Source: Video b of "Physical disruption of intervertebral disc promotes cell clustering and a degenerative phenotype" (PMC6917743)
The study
The authors culture small blocks (about 5 mm3) of human intervertebral disc, removed at spinal fusion surgery from patients with non-herniated discs. One block of each pair is left free, without restraint; the other sits in a perspex ring that limits radial but not vertical swelling. They test how mechanical restraint affects the matrix and the cells.

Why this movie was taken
It belongs to the live imaging of these explants over 36 h of culture. Nuclei are labelled with the live stain NucBlue (blue). Imaging is wide-field with a 20x objective, in an incubator at 37 °C and 5% CO2; phase contrast was used to locate nuclei within the matrix. Single panel, with no printed clock, label or scale bar. The paper mentions a time-lapse of an unconstrained sample, but the caption does not say whether this file shows a free or a ring-held block. Time-lapse was recorded at 6, 12 and 36 h; which of these this is, and the frame interval, are not stated.

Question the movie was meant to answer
Do the cell nuclei and surrounding tissue change position, shape or arrangement during culture, and if so how?

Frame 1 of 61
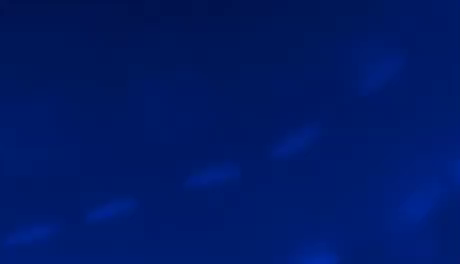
Human disc tissue is a sparse population of cells embedded in a pressurised matrix. Aggrecan's fixed negative charge draws in ions and water, so the tissue tends to swell, and in the intact disc the collagen network, vertebral endplates and body load hold that swelling in check. Cutting out a small block removes the outer restraint and severs collagen fibres. The block can then take up water and its fibres can lose tension or shift, unless a ring replaces the radial restraint. Cells are coupled to this matrix through their pericellular matrix and cytoskeleton, so their nuclei can serve as built-in markers of local strain, although a cell could also move or round up by itself.

At the start, NucBlue shows at least four elongated nuclei lying nearly end to end along a gently curved line, their long axes following it, with a fainter one continuing the row. Such rows are typical of annulus fibrosus cells lying between aligned collagen bundles, so this is probably annulus-like, still ordered matrix, though the collagen itself is unlabelled. Broader, hazier nuclei beside the row probably lie at other depths, so their rounder outlines cannot be taken as cell rounding. One frame cannot show whether the tissue is already swelling, or whether it is restrained.

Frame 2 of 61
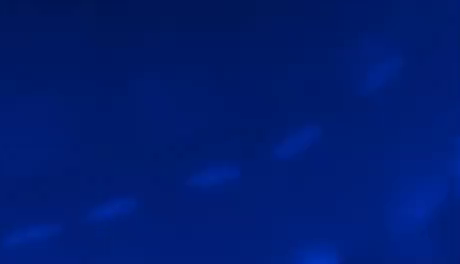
The matrix holds its cells in place over this single interval. The row of elongated nuclei keeps its curve, spacing and tilt, so there is no measurable stretching, shearing or turning of the tissue around them, and no cell has moved along the row or rounded up. That fits a slow process: in dense, proteoglycan-rich tissue, water has to seep through very fine pores, so a millimetre-sized block generally takes many minutes to hours to swell. Because the frame interval is unknown, a still pair of frames cannot tell a restrained block from a free one that has barely begun to move.

The hazy nucleus beside the row looks somewhat broader and brighter, but the background brightens as well, so this is more likely a change in signal or focus than nuclear swelling. These positions can serve as the baseline for later strain.

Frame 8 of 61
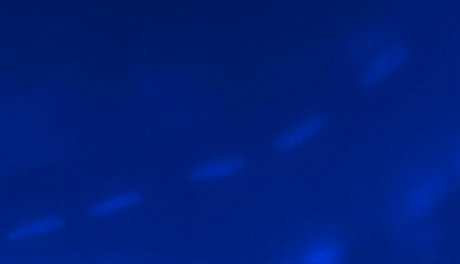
The tissue has begun to move, and it carries its cells along as one piece. All five nuclei of the row shift the same way, obliquely, about as much along the row as across it, by roughly a seventh of a nuclear length. The hazy nuclei at other depths shift with them. The shift builds up gradually rather than in one jump, so it is slow, steady creep.

Cells crawling on their own would be expected to differ in speed and direction, so the cells here are probably passengers in the matrix. The nuclei keep their spacing and elongated shape. The faint far-end nucleus moves somewhat farther across the row than its neighbours, which may be a trace of turning but is near the reading error. Water uptake elsewhere in the block could push this region bodily, but drift or settling of the whole explant would look the same. Only a lasting difference in displacement between nuclei would point to deformation. The row's crisper outlines probably reflect image quality rather than a nuclear change.

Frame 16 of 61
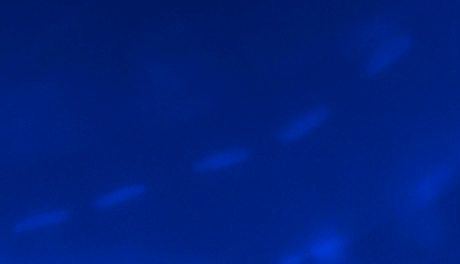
The matrix keeps creeping and still carries its cells with it. All five nuclei of the row advance about another sixth of a nuclear length, at a roughly steady pace close to the earlier one and still obliquely to the row. The hazy nuclei at other depths go the same way, and a further nucleus beside the brightest one is carried into view from outside the field. On that same side, a faint broad glow begins to show at the edge of the field, alongside the near half of the row, so more NucBlue-bright material may be arriving with the tissue.

The nuclei keep their slender shape, so the cells show no rounding and no sign of crawling independently. The fainter nucleus at the far end of the row may travel slightly farther than the one at the opposite end. That difference is close to the reading error, but if it grows it would mean slight rotation or deformation of the matrix. Sustained creep is what slow water uptake in the wider block could produce, though steady drift of the explant or stage remains equally possible.

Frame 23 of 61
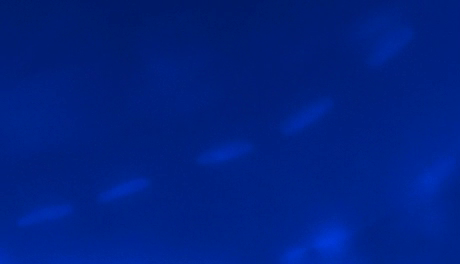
The matrix continues its slow creep with its cells still embedded. All five nuclei of the row advance in the same oblique direction by roughly a seventh of a nuclear length, at nearly the previous pace. The hazy nuclei at other depths follow, and the partner of the brightest one comes further into view. Alongside the near half of the row, a broad NucBlue-bright band now clearly rises into the field from the same side. It arrives with the moving tissue, so it is probably neighbouring material carried in, such as out-of-focus crowded nuclei or a tissue edge, rather than new staining of the matrix. No row cell changes its order or rounds up, so the nuclei still behave as passengers.

The faint nucleus at the far end again moves a little farther across the row than the one at the opposite end, while the row's overall length stays practically the same. That repeated difference points to a very slight turning of this region rather than stretch along the row, but it remains near the reading error. Uneven swelling elsewhere in the block could push and tilt the region this way; so could the explant settling or pivoting.

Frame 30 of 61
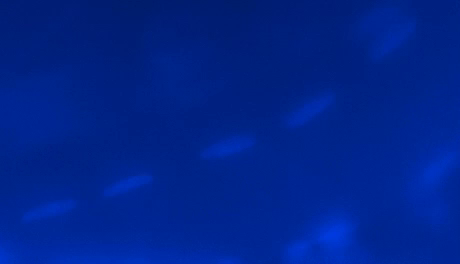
The matrix is still creeping and carrying its cells with it, but somewhat more slowly than before, and this region is also turning slightly. All five row nuclei advance about an eighth of a nuclear length, at a pace per frame roughly a sixth lower than over the previous interval. For the third time, the faint far end travels farther across the row than the opposite end, yet the row's length stays within about one percent.

That pattern fits a rotation of about half a degree better than stretch along the row, though some slight local strain could hide within the reading error. The hazy nuclei off the row follow too, so the cells still look like passengers and keep their slender shape. The NucBlue-bright band beside the near half of the row also rises further into the field, as expected if it belongs to the same moving tissue. Uneven swelling could tilt the region, but a pivoting explant would do the same. The hazy nuclei brighten abruptly together with the whole field in this single frame, which argues against a nuclear change.

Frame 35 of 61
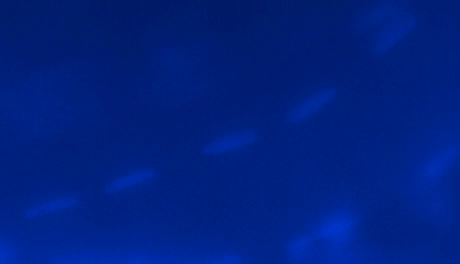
The matrix keeps carrying its cells in slow creep, at the same speed per frame as over the last interval, so the slowing seen there has not continued but the earlier pace has not returned. All five nuclei of the row advance by slightly less than a tenth of a nuclear length over this shorter interval. The hazy nuclei at other depths move the same way, and nothing suggests large sliding between layers. The bright band beside the near half of the row keeps rising into the field with them.

Movement across the row is again smaller at the near end, so the row tilts by a further third of a degree with its length unchanged. The step is small, but its sense is the same as before, which makes slight turning of this region more credible. Each nucleus stays slender and aligned with its neighbours, so the cells show no rounding or independent crawling.

The hazy nuclei dim along with the background, undoing the brief brightening and supporting a signal change rather than a nuclear one. Swelling elsewhere in the block and whole-explant drift remain equally possible.

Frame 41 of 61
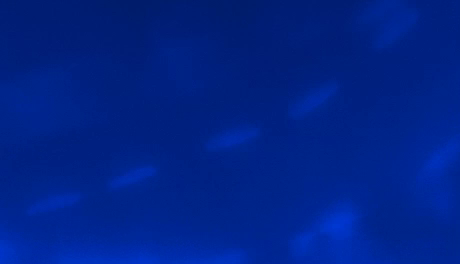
The matrix is still carrying its cells in creep, now about a third slower per frame than at the start. The row nuclei advance by slightly under a tenth of a nuclear length, obliquely and at least as much along the row as across it, and the hazy nuclei beside it move with them. The slowing could mean that swelling or fibre relaxation is tailing off, or simply that a drifting explant is settling.

The faint far-end nucleus again travels farther across the row than the one at the opposite end, while the row's length holds within reading error. Because this gradient keeps recurring, slight turning of the region now looks more likely. A gentle shear across the row would give nearly the same pattern, however, and these few nuclei cannot separate the two. Uneven swelling or released fibre tension could drive either, whereas a pivoting explant would give rotation alone.

The cells show no rounding or independent crawling, as expected if they remain attached to the surrounding matrix. The whole field dips and recovers in brightness, which carries no nuclear meaning, but the row nuclei also stand out less from their surroundings than before, probably through bleaching, dye loss or a small change of focus.

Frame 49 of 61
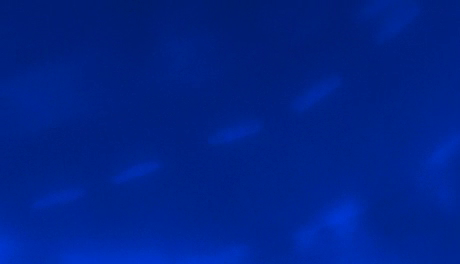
The matrix keeps creeping with its cells embedded, and the evidence that this region is turning gets stronger. The row nuclei advance by roughly a tenth to an eighth of a nuclear length, at the same pace per frame as over the last interval. The creep therefore holds at about two-thirds of its starting speed; it has slowed but not stopped, so the block is not at rest.

Movement across the row again grows toward the faint far end. The row tilts by about half a degree, with no measurable change in length. The bright hazy nucleus off the row goes with it, but over one interval the differences are too close to reading error to separate turning from shear. Uneven swelling could tilt the region, but so could the whole explant pivoting.

Row nuclei remain slender and keep their order, so nothing suggests active migration. The bright hazy pair merges somewhat, probably through overlapping out-of-focus glow. The band beside the near half of the row spreads further into view and is now about as bright as the pair, which is consistent with neighbouring material being carried in by the same movement.

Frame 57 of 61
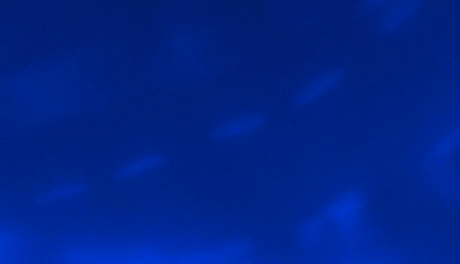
The matrix is still creeping with its cells embedded, at about the same reduced pace as over the last two intervals, roughly two-thirds of the starting speed. Row nuclei advance by about a tenth to a seventh of a nuclear length. Summed over the movie, the cells have been carried roughly one nuclear length without losing their order or slender shape, so they are probably passengers rather than migrants.

Movement across the row again grows toward the faint far-end nucleus. Row length changes by less than one percent, so the further tilt of somewhat under half a degree fits turning better than stretch. The along-row motion is too uniform, over this short step, to separate turning from shear. Shear would mean true matrix deformation, whereas turning could simply be the explant pivoting.

The row nuclei are dimmer against their surroundings, continuing a steady decline. Their outlines broaden only slightly, so bleaching or dye loss probably contributes, with a small loss of focus possible. No nucleus rounds up as it dims, so the fading gives no sign of a change in nuclear shape.

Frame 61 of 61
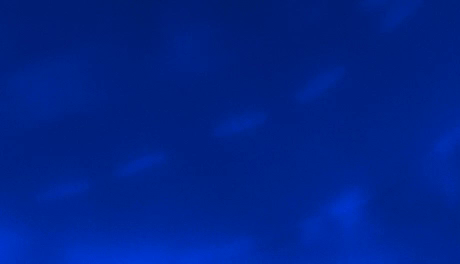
The matrix is still creeping when the movie ends, so this block has not come to rest, although it moves more slowly than at the start. The row nuclei move about a twentieth to a twelfth of a nuclear length in the same oblique direction, and the bright hazy pair goes with them. Cell order, alignment and slender shape persist, with no sign of rounding or crawling.

Over so few frames the larger movement toward the far end is hard to read, because the faint nucleus is now partly cut off. The row's tilt still increases slightly, however, and the small steps add up to about 3° since the start, well beyond the reading error. This region has therefore turned or been gently sheared.

Over the whole movie, the cells change position together while their arrangement is almost preserved, probably because the pericellular matrix still anchors them. Water uptake or fibre relaxation elsewhere could push this region, but explant or stage drift could carry it too, with a pivot to explain the turning. Movement this uniform cannot show swelling, or whether the block was restrained.

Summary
Disc cells sit in a pressurised matrix. Aggrecan draws in water, collagen resists the swelling, and cells are coupled to both, so NucBlue-stained nuclei report matrix movement. No clock is given, so times are frame numbers.

In frame 1, elongated nuclei form a curved row, probably between collagen bundles of annulus-like tissue. The tissue then carries row and off-row nuclei together, obliquely to the row, about one nuclear length by frame 61. The creep slows by roughly a third, mostly between frames 16 and 41, but never stops. The row turns steadily, by about 3° in total. From about frame 16 a broad NucBlue-bright band enters alongside the row's near half, advancing about as fast as the nuclei there, so it probably belongs to the same moving tissue.

The cells keep their order and slender shape, probably anchored by their pericellular matrix. Slow water uptake or fibre relaxation elsewhere could drive this, but so could a drifting, pivoting explant.

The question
Partly answered. Nuclei clearly change position: all move obliquely together (frames 2, 16, 30, 49 and 61). Their arrangement is largely preserved: the row turns about 3° and its four clear nuclei draw together by 1–2%, which could be slight contraction or a small tilt out of the focal plane. I see no lasting change in nuclear shape. The row nuclei lose about a third of their contrast with hardly any broadening, mostly after frame 30, so bleaching, dye loss or slight defocus is likelier than a structural change. The surrounding tissue is unlabelled, so its movement is inferred from cells at several depths. No local expansion is measurable, although this small field could miss swelling elsewhere. In the companion movie (Video a), a cluster of rounder nuclei shows no comparable common drift, but several of its nuclei become narrow or bent, and they dim too. Such shape change is not seen here. Which culture condition either movie shows is unstated, so this is not a test of restraint.

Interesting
1. *Creep slows.* This could mean swelling or fibre relaxation tailing off, or an explant settling. In other work, annulus specimens in saline take up water fastest in the first 10 minutes and then more slowly (PMC12565647), but without a clock the two cannot be matched. I am fairly sure of the slowing, not its cause. Fixed beads on the dish, tracked alongside nuclei in free and ring-held blocks, or in media of different osmolarity, would separate these.

2. *Turning that is not quite rigid.* The row does not lengthen, and the bright off-row pair moves nearly as a shared rotation predicts. However, the row's middle spans turn about 3.5° and its near-end span only about 2°, and the most defocused nuclei on the other side travel slightly farther along the row than a rigid turn allows. Layers at different depths may therefore shift slightly against each other, perhaps because swelling is uneven. I am confident of the turning, but not of this extra deformation, because blurred nuclei are hard to locate. Whole-block strain maps with second-harmonic imaging of collagen would test it.

3. *Cells packed differently beside the row.* The bright hazy pair and the band contrast with the singly spaced row. Human discs contain single cells, pairs and strings as healthy patterns, and clusters with degeneration (PMC9816436), so these could be a pair, a cluster, or cells overlapping in depth; the band could also be a tissue edge. Confidence is low. Confocal stacks with a membrane stain and pericellular collagen VI would tell, and EdU would test for recent division.

